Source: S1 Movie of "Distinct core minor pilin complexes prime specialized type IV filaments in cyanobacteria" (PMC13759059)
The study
The authors examine the type IV pili (thin surface filaments) of the unicellular cyanobacterium Synechocystis sp. PCC 6803, asking what the many low-abundance minor pilins do. They compare strains lacking different minor pilin genes, using structure prediction, motility and DNA-uptake assays, proteomics and live imaging.

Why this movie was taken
It is the reference strain, labelled WT, for the mutant movies. It has all its minor pilins, but its major pilin PilA1 carries a cysteine (T77C) so that a thiol-reactive dye can bind. Green is Alexa Fluor 488 maleimide on PilA1; red is taken to be chlorophyll autofluorescence, marking cell bodies (the caption does not state the colours). Cells grown 8 days on motility plates were labelled for 2 h, washed and immobilised on a 2% agar pad. Single-panel confocal view, 0.5 frames per second for 10 s, played at 5x real time; the clock is printed in the frames. Scale bar 5 µm.

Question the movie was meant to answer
What do the labelled pili look like on these cells, and does their number or length change over 10 s?

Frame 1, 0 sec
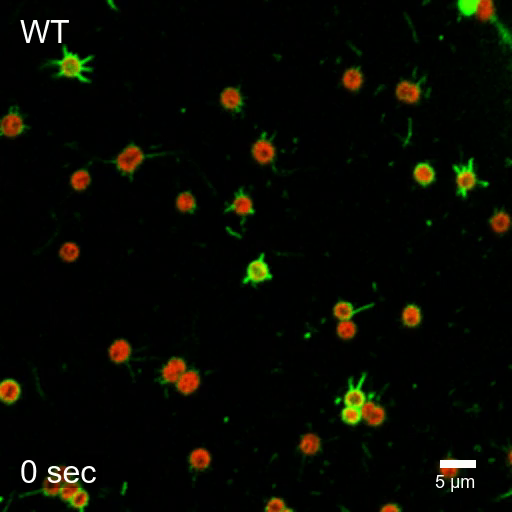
Synechocystis builds type IV pili from thousands of PilA1 subunits drawn from the inner membrane. In work on this and other type IV pilus systems, the motor PilB1 drives extension through the outer-membrane secretin PilQ, and PilT1 drives retraction, returning subunits to the membrane (PMC12288463). A pilus that attaches and retracts can drag the cell or help bring in DNA. Minor pilins are thought to help start the fibre and perhaps cap its tip, as shown in Myxococcus (PMC7541494), so this strain, with all of them, sets the baseline for pilus number, length and movement.

At 0 s most cells are piliated, but unequally. The chlorophyll-containing bodies, about 2.5 to 3 µm across and some paired or two-lobed as in division, carry PilA1 fibres ranging from short fringes to thin fibres over 10 µm long: the two-lobed cell left of centre sends out an arched one of about 12 µm, dim in its middle, and a fainter one on the opposite side. Some cells bear stout spikes all around; others, such as the single cell in the close-up, have a few faint fibres on one side. Single pili are only nanometres wide, so the stout spikes are probably bundles. PilA1 filaments lying away from any cell, including a 2.5 µm segment set apart from the stub on the spiky cell near the centre, are probably shed or sheared pili. Bright rims on some cells could be short pili, retracted labelled pilin or nonspecific dye binding. Whether any fibre is extending or retracting needs later frames.

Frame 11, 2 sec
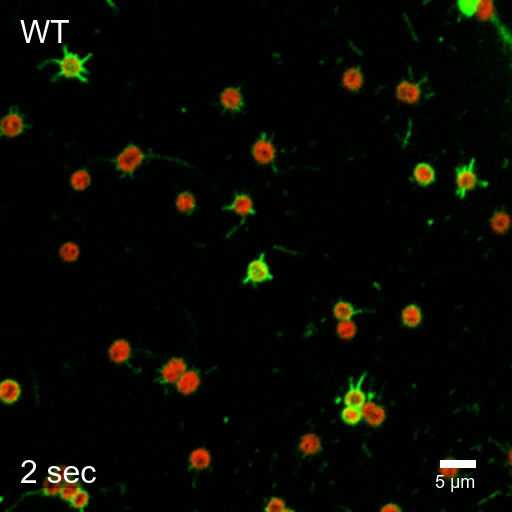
The thin pili are swinging and bending around their anchored bases, while the cell bodies stay in place on the agar. The paired cell's single pilus, about 3 µm long, swings by roughly 20° and its outer half dims, but it can still be followed to about the same length, so this looks like pivoting and tilting, not retraction. The two-lobed cell's 12 µm fibre relaxes from a sharper bend into a smooth arc and its dim middle brightens while its far part stays about as distant, so it has moved into the focal plane and has not grown. On that cell's opposite side, a faint fibre traced past a neighbouring cell loses most of its distal signal. Losing that many micrometres in 2 s would be unusually fast for retraction, so it has probably left the focal plane. Most stout spikes keep their length, as expected of stiffer bundles, but the upper-left cell's longest one curves along its outer half.

Thermal motion and residual fluid flow are probably enough to drive the swinging, and motor activity is not needed to explain it. Type IV pili in other bacteria can retract at around 1 µm/s, so a large retraction could show within 2 s, but none is clear here.

Below the spiky cell near the centre, the separate PilA1 segment turns by about 80° while the attached stub beside it stays put. That is how a loose pilus should behave, even though one of its ends now points toward the stub.

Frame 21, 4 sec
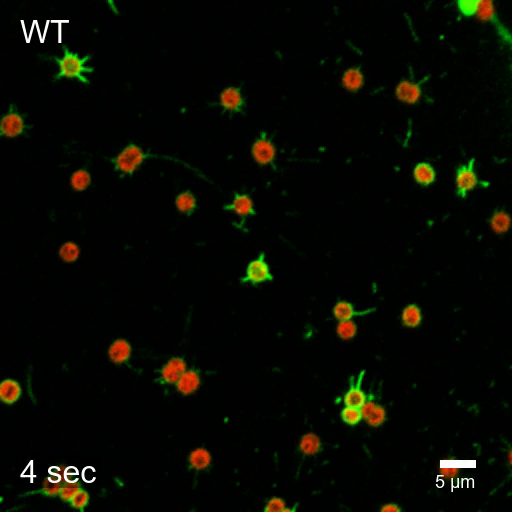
The attached pili keep flexing and tilting through the focal plane, with no clear net extension or retraction. The paired cell's pilus stays about 3 µm long while its faint outer half brightens into a gentle curve, and the two-lobed cell's longest fibre, about 12 µm, shows more of its outer part along nearly the same arc. Both changes fit fibres moving into focus better than PilA1 being added.

Below the spiky cell near the centre, the loose PilA1 segment has drifted toward the cell and now lies against the end of the attached stub, so the two make a compact, branched figure. It would be easy to read this as a 4 µm pilus shortening, but the segment was already separate and turning on its own, and the stub has kept its place.

The filament beside the brightly labelled central cell turns and fades with no visible attachment, and a short piece nearby also rotates. These are probably shed pili diffusing in the liquid film. Most stout spikes hold their position and length. The exception is the longest spike of the upper-left cell, whose outer part dims to a faint trace that still reaches almost as far. A retracting bundle should leave nothing beyond its tip, so this one has more probably tilted out of focus.

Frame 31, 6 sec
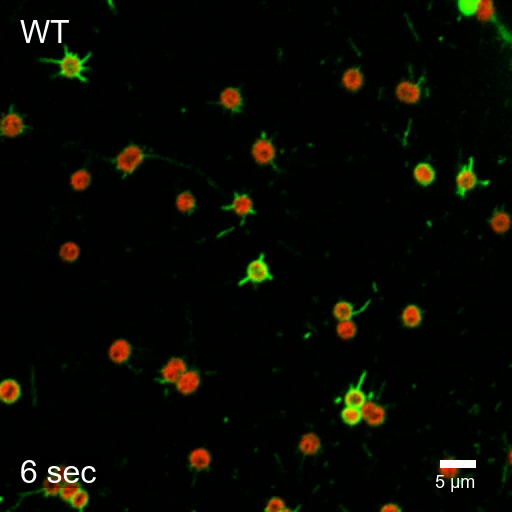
One spike now shortens in a way that tilting explains less easily. The upper brightly labelled cell of the lower-right cluster has carried two spikes; the left one loses about 1.1 µm in this interval, from about 2 µm beyond the cell surface to a stub of about 1 µm, while the spike beside it keeps its length. The stub points the same way as before and no faint trace is left beyond its tip. PilT1-type retraction at roughly 0.5 µm/s would produce this and is within the range known for type IV pili. Breakage of the outer part, or a steep tilt out of the focal plane, remains possible.

Elsewhere the PilA1 fibres are being rearranged by bending and drifting. Below the spiky cell near the centre, the loose segment, about 2.5 µm long, has moved off the attached stub again, and the stub is unchanged. The paired cell's pilus swings back by nearly 30° and curves, still about 3 µm long. The two-lobed cell's longest fibre dims midway while more distal parts remain visible, unlike a tip withdrawing toward its base.

Other spikes change in ways that fit tilting into focus: the upper-left cell's longest one becomes bright along its length where a faint trace already lay, and one on the brightly labelled central cell looks a little over half a micrometre longer as its angle shifts. Slight extension of the second cannot be excluded.

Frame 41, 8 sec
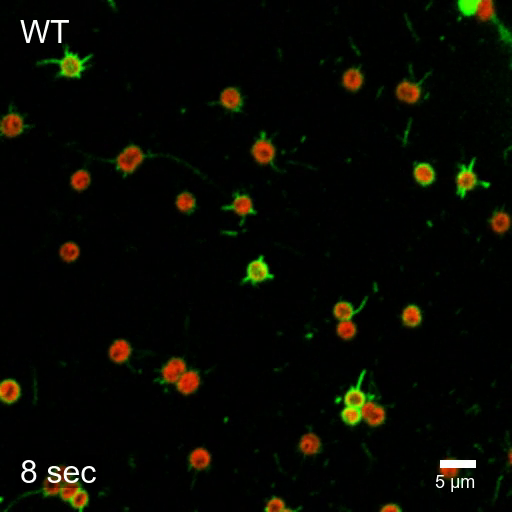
A second cell now shows a spike shortening toward its base. The spike on the upper-left cell that points toward the field centre loses about 1 µm, leaving a short, sharply ending stub less than 1 µm long, while the same cell's longest spike stays fully extended. In the lower-right cluster, the spike that shortened earlier loses a further 0.2 µm without re-lengthening, and the bright central cell's upper spike shortens by 0.3 to 0.4 µm. About 0.5 µm/s for the largest change is a plausible speed for a type IV pilus motor, so retraction is a real candidate, although breakage or a steep tilt away from the focal plane could look the same. If these stout spikes are bundles, several pili would have to retract together.

Most other motion is bending. The two-lobed cell's longest pilus bows into a tighter arc and its dim middle is visible again, so the fibre was intact and had only left the focal plane. On that cell's opposite side, a fibre can now be followed for at least 7 µm; separate faint pieces already lay along this path, so it has tilted into focus and has not grown. The bright central cell's lower-left spike looks at least half a micrometre shorter but leaves a faint trace beyond, which fits tilting. The paired cell's pilus swings a further 10° or so, still about 3 µm long, and the loose segment below the spiky cell turns by about 30°.

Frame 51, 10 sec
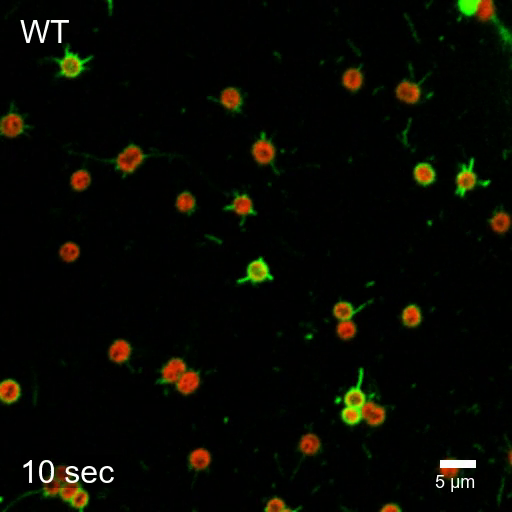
The spikes that shortened have not come back. The upper-left cell's shortened spike loses another 0.4 µm and is nearly at the cell rim, the one in the lower-right cluster is a low bump, and the bright central cell's upper spike loses about 0.2 µm more. A fibre swinging through the focal plane should often reappear, so continued one-way loss favours retraction by the pilus motor over tilting. The evidence is incomplete: the cell rims do not brighten detectably, as return of labelled PilA1 might make them do, and breakage is not excluded.

Other spikes show what tilting looks like. The bright central cell's lower-left spike lengthens again by roughly 0.5 to 0.7 µm after shortening, and the upper-left cell's longest spike dims but leaves faint distal signal.

Thin fibres keep bending. The two-lobed cell's longest pilus straightens near its base and its outer part fades, while the opposite fibre brightens farther out. The paired cell's pilus swings back by nearly 20°, still about 3 µm long. The loose segment below the spiky cell drifts about 2 µm farther away and rotates while the stub stays put, carried by Brownian motion or flow.

Over 10 s, then, most pili keep their number and length, but a few spikes on strongly labelled cells shorten without visible recovery. Brief motor activity could fall between the 2 s images, and extension using unlabelled pilin would be hard to see.

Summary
Synechocystis assembles PilA1 subunits from its inner membrane into type IV pili. From other work, PilB1 powers extension and PilT1 retraction, and minor pilins probably help start the fibre (PMC12288463). At 0 s these cells carry anything from almost no visible PilA1 fibres to short fringes, stout spikes that are probably bundles, and thin fibres of up to about 12 µm. From 0 to 10 s the cell bodies stay in place while the thin pili swing and bend, as expected from thermal motion or fluid flow. The paired cell's pilus pivots over roughly 50° at about 3 µm long. The two-lobed cell's 12 µm fibre bends and passes in and out of focus, and the fibre on its opposite side, faint in pieces earlier, can be followed for at least 7 µm from 8 s. A few stout spikes behave differently: one in the lower-right cluster loses about 1.1 µm from 4 to 6 s, one on the upper-left cell about 1 µm from 6 to 8 s, and the bright central cell's upper spike about 0.6 µm from 6 to 10 s. None re-lengthens. Below the spiky central cell, a segment separate from the stub throughout, except when it lies against it at 4 s, drifts away by 10 s, so it is a detached pilus.

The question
The movie answers partly. It shows the pili's appearance clearly: spiky, fringed and nearly bare cells, with long flexible fibres best seen at 2 and 8 s. Most pili keep their number and length, most securely the paired cell's pilus. The shortening spikes are the exception. Their ends stay sharp with no faint signal beyond, neighbouring spikes persist, and about 0.5 µm/s suits a pilus motor, so retraction is the leading reading. Breakage, or a steep tilt out of the single focal plane, is not excluded. No clear extension is seen; the neighbour of the lower-right cluster's shortening spike gains about 0.5 µm over 10 s, which tilting could explain. The 2 s sampling cannot exclude brief motor activity.

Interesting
1. Touching cells differ in piliation. In the vertical pair, one cell bears the long pilus and its partner none visible; in the lower-right cluster, strongly labelled cells touch weakly labelled ones. The difference is clear in this plane, its cause is not. Unequal inheritance, PilA1 expression or dye access are possible. Lineage tracking with z-stacks and a *pilA1* reporter would help.

2. Stout spikes shorten one at a time while their neighbours on the same cell stay. The ΔpilA9-12 movie also shows a spike disappearing while another emerges on the same cell, whereas spikes on two cells in the ΔpilA7-8 movie stay nearly unchanged for 10 s. If spikes are bundles, this would need local, coordinated motor activity; this is a guess. Imaging a strain without *pilT1* with fast z-stacks would separate retraction from tilting. Loose filaments also differ: the central segment drifts, whereas one below the upper-right piliated cell keeps its place and may adhere to the agar.

3. A very bright body with little chlorophyll signal touches a cell at the upper edge, near a thick, labelled strand. It could be a dead cell whose internal thiols bound dye, or aggregated pilin; this is a guess. A viability stain and a strain lacking the PilA1 cysteine would separate these.

